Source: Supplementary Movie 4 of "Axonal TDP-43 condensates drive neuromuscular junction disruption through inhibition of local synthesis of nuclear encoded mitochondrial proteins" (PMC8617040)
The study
The authors study the ALS-linked protein TDP-43 in motor axons and neuromuscular junctions (NMJs), using mice, patient-derived neurons and nerve-muscle co-cultures. One part tests whether protein synthesis on the axon side of the NMJ matters for NMJ function.

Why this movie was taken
It is the untreated control for a test in which puromycin, a protein synthesis inhibitor, is added only to the NMJ compartment. Wild-type mouse motor neurons grow with primary mouse muscle cells in a microfluidic chamber; axons reach the muscle in the distal compartment. The muscle cells were transfected for puromycin resistance. Axons and muscles are loaded with the calcium dye Oregon-Green BAPTA (OGB), shown in false colour (colour scale not given). Single panel, spinning disc confocal, about 10 days of co-culture by the movie legend (methods say 12). Recorded at 25 frames per second; the printed clock runs from 00:00 to 00:14 sec. Arrowheads, where shown, mark a presynaptic axon and a muscle. Scale bar 20 µm.

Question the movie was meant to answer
Does OGB signal change in the axons and muscles of an untreated co-culture, where and when, and is there any relation between the two?

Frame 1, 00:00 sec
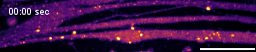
Motor axons that have grown through the microchannels meet primary myotubes here, in the compartment where they can form neuromuscular junctions. The long, parallel bands are most likely myotubes, and the thin process running obliquely between two of them is probably an axon, though no arrowhead confirms it yet.

At a working junction, an action potential opens presynaptic calcium channels and the terminal releases acetylcholine. Receptors on the muscle then depolarise its membrane, and the sarcoplasmic reticulum releases calcium that drives contraction. OGB brightens when it binds calcium, so it can report both sides, although myotubes in culture can also fire without a nerve. This untreated co-culture sets the baseline for asking whether blocking local protein synthesis in axons impairs that transmission; resistance to puromycin in the transfected muscle is meant to confine the block to the axon side.

At this moment the myotubes hold a moderate, fairly even OGB signal along their length, with no bright front, so they are probably at rest. The lowest myotube is brighter, especially at its swelling, but dye loading or thickness could explain that as well as higher calcium. The small intense spots are probably dye trapped in organelles or debris; only changes over time can separate them from calcium signals.

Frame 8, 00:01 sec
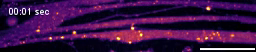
The myotubes and the probable axon stay quiet over this first second or so. OGB signal in each myotube keeps its level, with no rise spreading along the fibre, and none of the myotubes shortens or shifts, so there is no sign of sarcoplasmic reticulum calcium release or contraction. The thin oblique process also shows no rise beyond flicker, so there is no presynaptic event to match to a muscle response. A single brief axonal spike could still be too small or too short to stand out in so thin a process.

The lowest myotube stays brighter without fading. A twitch-type transient would normally begin to decay on this timescale, so the difference more likely reflects dye loading, thickness or a steadily higher resting calcium. The intense spots also hold their place and brightness, which favours trapped dye over local calcium release. This is a resting baseline; it does not yet tell us whether the junctions work.

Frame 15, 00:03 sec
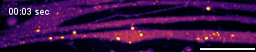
The co-culture is still at rest. Neither the myotubes nor the probable axon shows an OGB rise larger than flicker, and no myotube shortens or pulls on its neighbours, so there is no sign of a propagated muscle transient or a twitch through about 3 seconds.

The brighter lowest myotube holds its level, including at the swelling. This further weakens the idea that it was caught in the decay of a twitch and leaves dye loading, thickness or a steadily higher resting calcium.

The silence does not mean the junctions have failed. No stimulus is described here, so muscle activation would depend on spontaneous motor neuron firing or on the myotubes' own excitability, and either could be intermittent, with gaps of seconds. With neither partner showing a clear event, the relation between axon and muscle calcium remains untested.

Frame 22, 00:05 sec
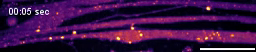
The co-culture remains at rest through about 5 seconds. No myotube shows an OGB rise that spreads along its length, and none shortens or shifts its edge, so neither a propagated sarcoplasmic reticulum calcium release nor a twitch has occurred. The swelling of the lowest myotube looks marginally brighter in places, but the difference is patchy and close to the flicker. A slow local calcium rise there is possible but not established.

The thin oblique process, the probable axon, also keeps its level, so no presynaptic signal precedes or accompanies anything in the muscle. If these cells are active at all, their events must be separated by silent gaps of at least several seconds, or be too small for OGB to resolve here. The quiet period does provide a stable resting level for both partners, against which a later transient should stand out.

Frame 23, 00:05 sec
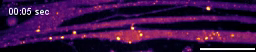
The myotubes and the probable axon did not visibly change over this interval of less than a second. OGB signal stays level along every myotube and in the thin oblique process, and no myotube edge moves, so neither muscle calcium release nor a twitch is evident.

In the swelling of the lowest myotube, the slightly brighter patches shift from place to place without a net rise. That weakens the slow local calcium rise I raised in the last note, because a real release should build up or spread from a fixed site; flicker in a thick, well-loaded part of the cell is the simpler reading. The intense spots on and beside this myotube stay fixed, as trapped dye would. Both partners therefore remain at resting calcium, and their coupling is still untested.

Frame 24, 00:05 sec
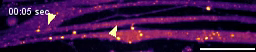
Both the nerve and muscle sides are still at resting calcium. OGB signal stays level in the parallel bands and at both newly marked sites, with no spreading rise and no shift of any edge, so I see neither presynaptic calcium entry nor a muscle twitch.

The arrowheads identify the pair to watch, one presynaptic axon and one muscle, though not which is which. The narrow tip of one ends just short of a faint streak where the middle band leaves the broad sheet. That streak lies roughly in line with the oblique process, so both could belong to one axon running along the edge of the middle band. The other tip touches the middle band itself, which makes that band the likely muscle.

By the scale bar, the bands are only about 2 to 4 µm wide, thin for myotubes. Slimness does not rule out muscle here, because in the companion movie from the same experiment a band about 3 µm wide shows the abrupt calcium rise along its whole visible length expected of a muscle fibre. The marks are annotation, not evidence of a signal.

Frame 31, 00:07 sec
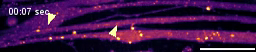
Both marked partners are still at resting calcium. From about 5 to 7 seconds, OGB signal stays within flicker along the faint streak and the slender middle band that the arrowheads indicate, along the oblique process, and in the lowest band with its swelling. No edge shortens or pulls, so I see neither a clear burst of axonal firing nor muscle calcium release.

In other muscle preparations, a high-affinity dye such as OGB typically reports a twitch as a fast rise with a slower decay, so a fibre-wide muscle response should have left a visible trace here. A single axonal spike could be missed: in frog motor terminals its OGB signal decays with a time constant of about 90 ms (PMC4285738), shorter than the quarter second between these frames. The motor neurons may simply fire rarely, but the silence cannot distinguish a quiet neuron from a weak junction.

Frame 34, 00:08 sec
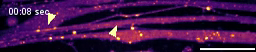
Motor axons are now firing, while the muscle stays at resting calcium. Late in the eighth second OGB signal lifts together, within one quarter-second frame, in two bead-like swellings of the oblique process and in the stretch below the first arrowhead. The thinner axon between them follows about a frame later. Nothing moves along the axon, so calcium is rising in place.

Action potentials probably open voltage-gated calcium channels, with the most entry or the most dye in the varicosities. A climb over several frames suggests a burst of spikes rather than one. The lag of the thin segments probably reflects weaker local entry, since a spike would cross this distance in far less than a frame.

The oblique process runs along the edge of the middle band into the stretch at the first arrowhead, so the two behave as one axon and the second arrowhead probably marks the middle band as muscle.

The activity is not confined to this axon. A second fine process along the opposite edge of the middle band, another along the facing border of the lowest band, and several strands where the bands converge are also beginning to rise. These may be branches of one motor axon or several axons firing together. The interior of the middle band neither rises nor shortens, so transmission is not shown.

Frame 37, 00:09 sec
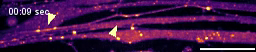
The axons' calcium is still climbing and reaches its peak at about 9 seconds, and the muscle has not answered. The stretch below the first arrowhead goes from about two thirds of its peak to full height, and the thin parts of the oblique axon more than double their rise, so calcium evens out along a process that first lit up mainly at its beads. The axon also becomes visible beyond the intense spot at its far end.

The other fine processes peak at the same time, including those hugging the middle and lowest bands. A bead-like patch on the outer border of the lowest band brightens strongly too, and could be a varicosity or terminal lying on it.

In frog motor terminals, the OGB signal from a single spike decays with a time constant of about 90 ms (PMC4285738). A climb of more than a second therefore suggests repeated firing, with calcium entry outpacing pumping and mitochondrial uptake until the two balance or the dye nears saturation.

The interiors of the middle and lowest bands, including the swelling, keep their resting level, and neither band shortens. Fast transmission would excite muscle within milliseconds, so this silence suggests that the axonal activity is not driving these fibres past threshold, or does not reach a working junction on them.

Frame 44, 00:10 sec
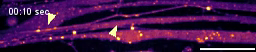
The axons' calcium has begun to fall back, and the muscle still has not answered. By about 10 to 11 seconds, OGB signal in the stretch below the first arrowhead has dropped to about 70% of its peak rise, the two large beads of the oblique axon to about three quarters, and the thin axon between them to about 80%. The bead at the oblique-axon end of the marked stretch falls fastest, to little over half. The fine processes along the muscle edges decline over the same seconds.

Firing has probably slowed or stopped, so that calcium pumps, sodium-calcium exchange and mitochondrial uptake now outpace entry. The intense spot at the other end of the stretch stays bright, but it was already intense before the axon fired, so trapped dye with the active axon beside or over it explains it better than a store of calcium that clears slowly. Bleaching fits the fall poorly, because the muscle bands in the same field do not fade.

The interiors of the middle band and the lowest band, swelling included, neither brighten nor shorten. So far this axonal event has no visible muscle counterpart.

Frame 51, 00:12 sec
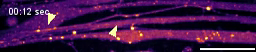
The axons' calcium is still being cleared, slowly and without a fresh burst, and the muscle stays at rest. By about 12 seconds, OGB signal in the stretch below the first arrowhead has drifted down to about 60% of its peak rise, and the beads and thin parts of the oblique axon to about two thirds, so the fall is slower than in the first seconds after the peak. The intense spot at the end of the stretch loses part of the small extra brightness it gained during firing, as expected if trapped dye sits beside or under an axon that is recovering.

A decline over seconds is far slower than recovery from a single spike. Pumps may be removing the load of a long burst while dye binding slows the fall, or sparse firing may continue below what we can resolve. Mitochondria could also prolong it: in mouse motor terminals they take up calcium during spike trains and release it slowly afterwards (PMC9133601).

The marked middle band and the lowest band neither brighten nor shorten. A muscle response locked to the onset of axonal firing is therefore absent here, although transmission too weak to trigger a twitch would go unseen.

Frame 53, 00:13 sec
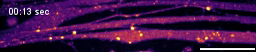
The axons are still clearing calcium slowly, and no second burst of firing has begun. Over this half second, OGB signal along the marked stretch and in the beads of the oblique axon slips slightly further, while the thin parts hardly change; the beads stay brighter than the axon between them. Calcium entry has therefore probably fallen to a low rate, with pumps and mitochondria removing the remaining load. A long tail fits recovery from a sustained burst better than from one spike, although dye buffering would lengthen it too. The arrowheads are gone, which is only a change in annotation.

The marked middle band, probably the muscle, neither brightens nor shortens, and the lowest band also holds its level. Several seconds after the axon's rise, a delayed twitch driven by it is now unlikely. A slow muscle rise is not building up either: the interiors of both bands remain within about 1% of their starting level on the colour scale, while the brightening beside them is confined to the thin processes along their edges.

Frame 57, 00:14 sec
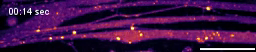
The axons end the recording still recovering, with calcium above rest and no second burst. OGB signal in the stretch the arrowhead marked and in the beads of the oblique axon is now down to about half of its peak rise, and these beads lose more than the stretch does over this last second. The fine processes along the muscle edges are also still above rest. Residual calcium is therefore probably still being pumped out or taken up by mitochondria, with dye buffering prolonging the tail.

Neither the middle band, probably the muscle, nor the lowest band rises or shortens, so this co-culture shows one sustained event shared by many axonal processes, with no fibre-wide calcium response or visible twitch. That does not show the junctions are silent: transmission could be subthreshold, or these axons may lie on the muscle without a working junction. A single event cannot establish a relation between axon and muscle; that needs intensity traces from both, over repeated events.

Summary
Motor axons and muscle share this compartment. Axonal spikes open calcium channels; at a working junction, acetylcholine release then excites muscle, which releases calcium from its sarcoplasmic reticulum. OGB reports calcium on both sides.

Until late in 00:07, both partners stayed at resting calcium. Then calcium rose along the thin oblique axon and the stretch at the first arrowhead, which behave as one axon running along the edge of the middle band. Two varicosities and the stretch rose together within a quarter second, and the thin parts followed about a frame later. Many other fine processes rose in the same event, including some that hug the edges of the middle and lowest bands. The signal peaked at about 00:09 and had fallen to about half of its peak rise at 00:14. A burst of spikes, followed by pumping and mitochondrial uptake, is the likely cause, although I saw no spikes directly.

The interiors of the muscle bands stayed within about 1% of their starting level on the colour scale throughout, and no band shortened.

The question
The movie answers partly. OGB signal clearly changes in the axons, from late 00:07, and stays raised to 00:14. I found no muscle response. The signal that brightens on the middle and lowest bands lies in thin lines and spots along their edges, as axons would, while their interiors stay flat. So here the axons were active and the marked muscle did not visibly follow.

This disagrees with the legend, which says that the marked axon and muscle become active simultaneously. The companion movie, labelled as puromycin-treated with an unresponsive muscle, does show such a response: a band brightens along most of its visible length within one quarter-second frame at 00:07, by about 40% on the colour scale, and an axon-like spot touching it rises with it. The two files therefore show the reverse of their legends. Exchanged files are one explanation, but I cannot confirm it. In a similar chamber, calcium events synchronised between axons and innervated myotubes were abolished when motor neuron firing was blocked (PMC4359927), so coupling is expected in healthy cultures. One axonal event, with no stimulus described, does not show whether transmission works or fails, nor what puromycin does.

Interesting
1. The axons' calcium rose within about a second, but half of the rise remained five seconds after the peak. A single spike gives an OGB signal that decays in about 90 ms in frog motor terminals (PMC4285738), so this could mean prolonged firing, slow release from mitochondria or dye buffering. I am confident of the slow tail, not its cause. Imaging with a low-affinity dye during evoked single spikes and trains, with and without mitochondrial uptake blocked, would separate these.

2. Many separate-looking processes rose within about half a second of each other. They could be branches of one motor axon, or several axons driven by a shared burst among the cell bodies. I am confident that they rise together, unsure how they connect. Sparse labelling of single motor neurons, or silencing the cell-body compartment with tetrodotoxin, would test this.

3. A bead-like patch on the outer border of the lowest band brightened strongly while the band beside it stayed flat. It could be a terminal without effective transmission, or a swelling of an axon merely passing over the muscle. This is tentative. Staining for synaptic vesicle proteins and acetylcholine receptors at the same spot, with muscle voltage recorded during axonal firing, would decide.

